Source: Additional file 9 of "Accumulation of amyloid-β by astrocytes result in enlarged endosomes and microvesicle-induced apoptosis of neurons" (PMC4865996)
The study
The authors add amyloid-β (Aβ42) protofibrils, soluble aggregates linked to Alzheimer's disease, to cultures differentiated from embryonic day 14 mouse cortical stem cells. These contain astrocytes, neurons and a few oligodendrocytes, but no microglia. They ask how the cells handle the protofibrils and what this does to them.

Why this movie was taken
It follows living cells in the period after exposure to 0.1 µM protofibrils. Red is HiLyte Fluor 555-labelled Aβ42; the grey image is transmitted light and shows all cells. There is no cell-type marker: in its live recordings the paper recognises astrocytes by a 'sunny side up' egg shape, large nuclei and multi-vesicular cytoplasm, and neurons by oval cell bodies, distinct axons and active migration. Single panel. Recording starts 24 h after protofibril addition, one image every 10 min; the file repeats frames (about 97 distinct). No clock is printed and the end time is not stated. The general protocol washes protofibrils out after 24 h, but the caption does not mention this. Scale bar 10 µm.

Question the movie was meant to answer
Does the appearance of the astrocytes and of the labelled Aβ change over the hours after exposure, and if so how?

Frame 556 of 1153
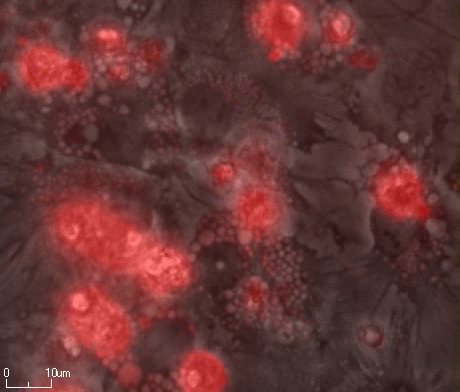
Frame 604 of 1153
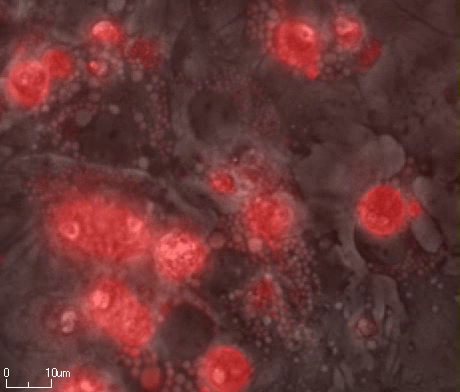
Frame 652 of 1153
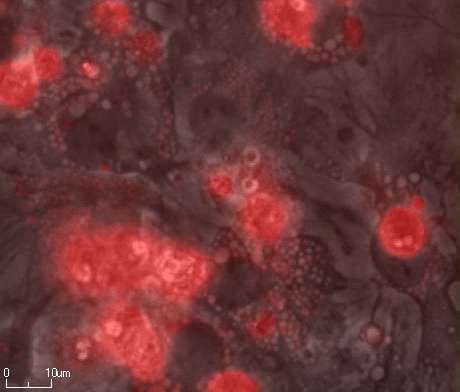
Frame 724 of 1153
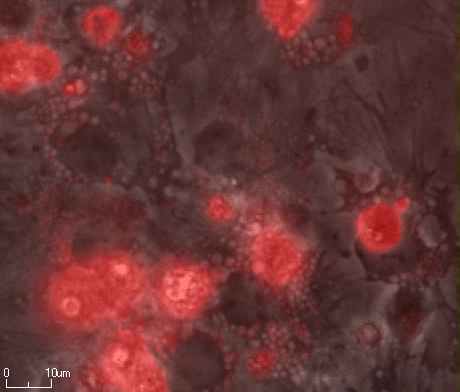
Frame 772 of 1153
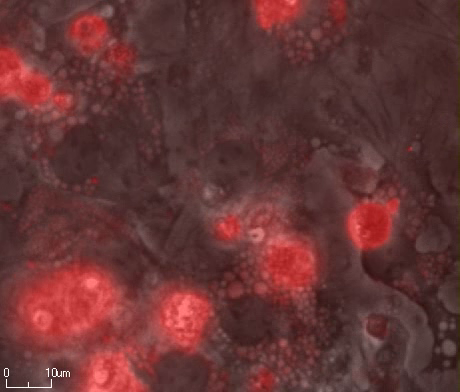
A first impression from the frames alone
One store changes from coarse granules to a smooth, smaller ball while the coarse lower clump stays granular. The frames show the right-hand store irregular and granular up to 556-587, nearly smooth and round by 604, and narrowing from about 12 to about 10 µm later. The coarse lower clump keeps its granules and its size of about 12 µm in the same images, so a general focus or exposure change is a poor explanation. Inference: neighbouring stores may be at different processing stages (compaction, partial digestion, acidification) or under different membrane tension. This would be a visible change in a store within a culture that otherwise appears only to retain Aβ. Saturated signal hides whether total label fell.

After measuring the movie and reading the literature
A granular amyloid store turns smooth and dark
In one of the amyloid-labelled inclusions in this film, bright granules disappeared and left a smooth dark ball that looked somewhat smaller, while a neighbouring inclusion stayed lumpy; one small inclusion in a second film did the same and a larger one probably did, but the cause was not tested.

One Aβ-labelled body in this film, beside the nucleus of what is taken for an astrocyte, changes its look; a chosen neighbour does not. What caused it cannot be tested here: red is clipped, and there is no depth, lysosomal or nuclear dye, nor unexposed control.

Up to frame 525 the body is covered by bright granules, seen in transmitted light. From 549 a dark patch appears beneath them, and between 597 and 621 the interior goes from slightly brighter to darker than its surroundings. Two bright vesicles then linger. Texture rebounds at 645-669 to its earlier value and is then no lower than in other stores; darkness is what sets this one apart. The ball is uniform only later, when the whole image is also less sharp, so the final smoothness is exaggerated. At 621-789 sharpness is normal and the lower clump keeps its granules, so the change itself is not a global artefact.

The reported shrinkage needs correction. Its first part is mostly a sharpening red edge. After that the clipped outline falls from 10.8 to 9.0 µm, while the dark core stays at 6-7 µm. Loss of label cannot be measured.

I favour loss or merging of vesicles lying over a dense body, at about even odds. The body was granular while label was faint, and the authors place Aβ around condensed nuclei of engulfed dead cells; that this body is one is inference. The main rival is tumbling or sinking into focus: satellite and last vesicles change side as the edge sharpens. It accounts for the sudden step, less well for later granule loss. Digestion, acidification and membrane tension remain untested.

Elsewhere, one small store in a second film makes the same change, and a 10 µm store probably does. Most do not: no second clear case in this film, and 31 of 671 large detections in the other are dark and smooth, about 20 being that one store.

The movie's date is probably wrong. Fig. 2a at 24 h matches the opening of the file called Additional file 6, Fig. 6a matches its giant vacuole, and Fig. 2a's left ball resembles this store. The event then falls about 12-13.5 h into exposure, not in later storage. This is a visual match only.

The nearest paper is the source, which shows the store but, in passages read, not its change. I call it a new case of a known kind, of modest interest.

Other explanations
1. Tumbling, or sinking into the focal plane, as main cause: about 35%, and likely contributory. For: satellite and residual vesicles change side, red edge sharpens at 621-645, core size is constant. Against: remaining granules are lost over about ten further images, and the outline shrinks afterwards at constant edge width.
2. Global focus, exposure or compression for 603-789: about 5%. Against: normal sharpness, clump unchanged. It does exaggerate the smoothness after 813.
3. Bleaching or clipping for the size part only: about 25%. For: clipped red, no integrated signal. Against: the clump does not shrink.
4. Identity swap: about 2%; satellite and nucleus persist.
5. Partial digestion or acidification: about 8%. No test here; LysoTracker did not overlap Aβ inclusions in the paper. Membrane tension: untested.

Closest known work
Nearest: PMC4865996 (source, opened in passages): same cells, Aβ gathering on stored condensed dead cells, same store probably in Fig. 2a. Left as new: following one store from vesicle-covered to smooth and dark.
PMC3312890 (opened, passages): same culture type; astrocytes engulf whole dead cells, held in spacious vacuoles and stored; no labelled Aβ, no such transition in the passages read.
PMC8173980 (opened, passages): inclusions more densely packed in small cells and scattered in large ones; compares cells, not one store over time.
PMC9940442 (opened, passages): Aβ in human astrocytes with a later partial fall in signal; no single-store texture.
PMC9809017 (opened, passages): nothing relevant to compaction returned.
PMC9225945 and PMC7612538 (not opened, abstracts only): microglial building of dense-core plaques; live corpse clearance in fly macrophages.

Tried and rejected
Global focus, exposure and repeated frames as the cause of the 603 step: rejected for 603-789, not for the late extra smoothness. Identity swap: rejected on the satellite. Generality: not supported in this movie, no second clear transition among 232 other detections. Rigid in-plane rotation: does not fit, since by eye the satellite moves about 30 degrees while the vesicles go from top to bottom; out-of-plane tumbling is not excluded. Dark-core shrinkage: looked for, not found. Segmentation missed the store at frames 1 and 429.

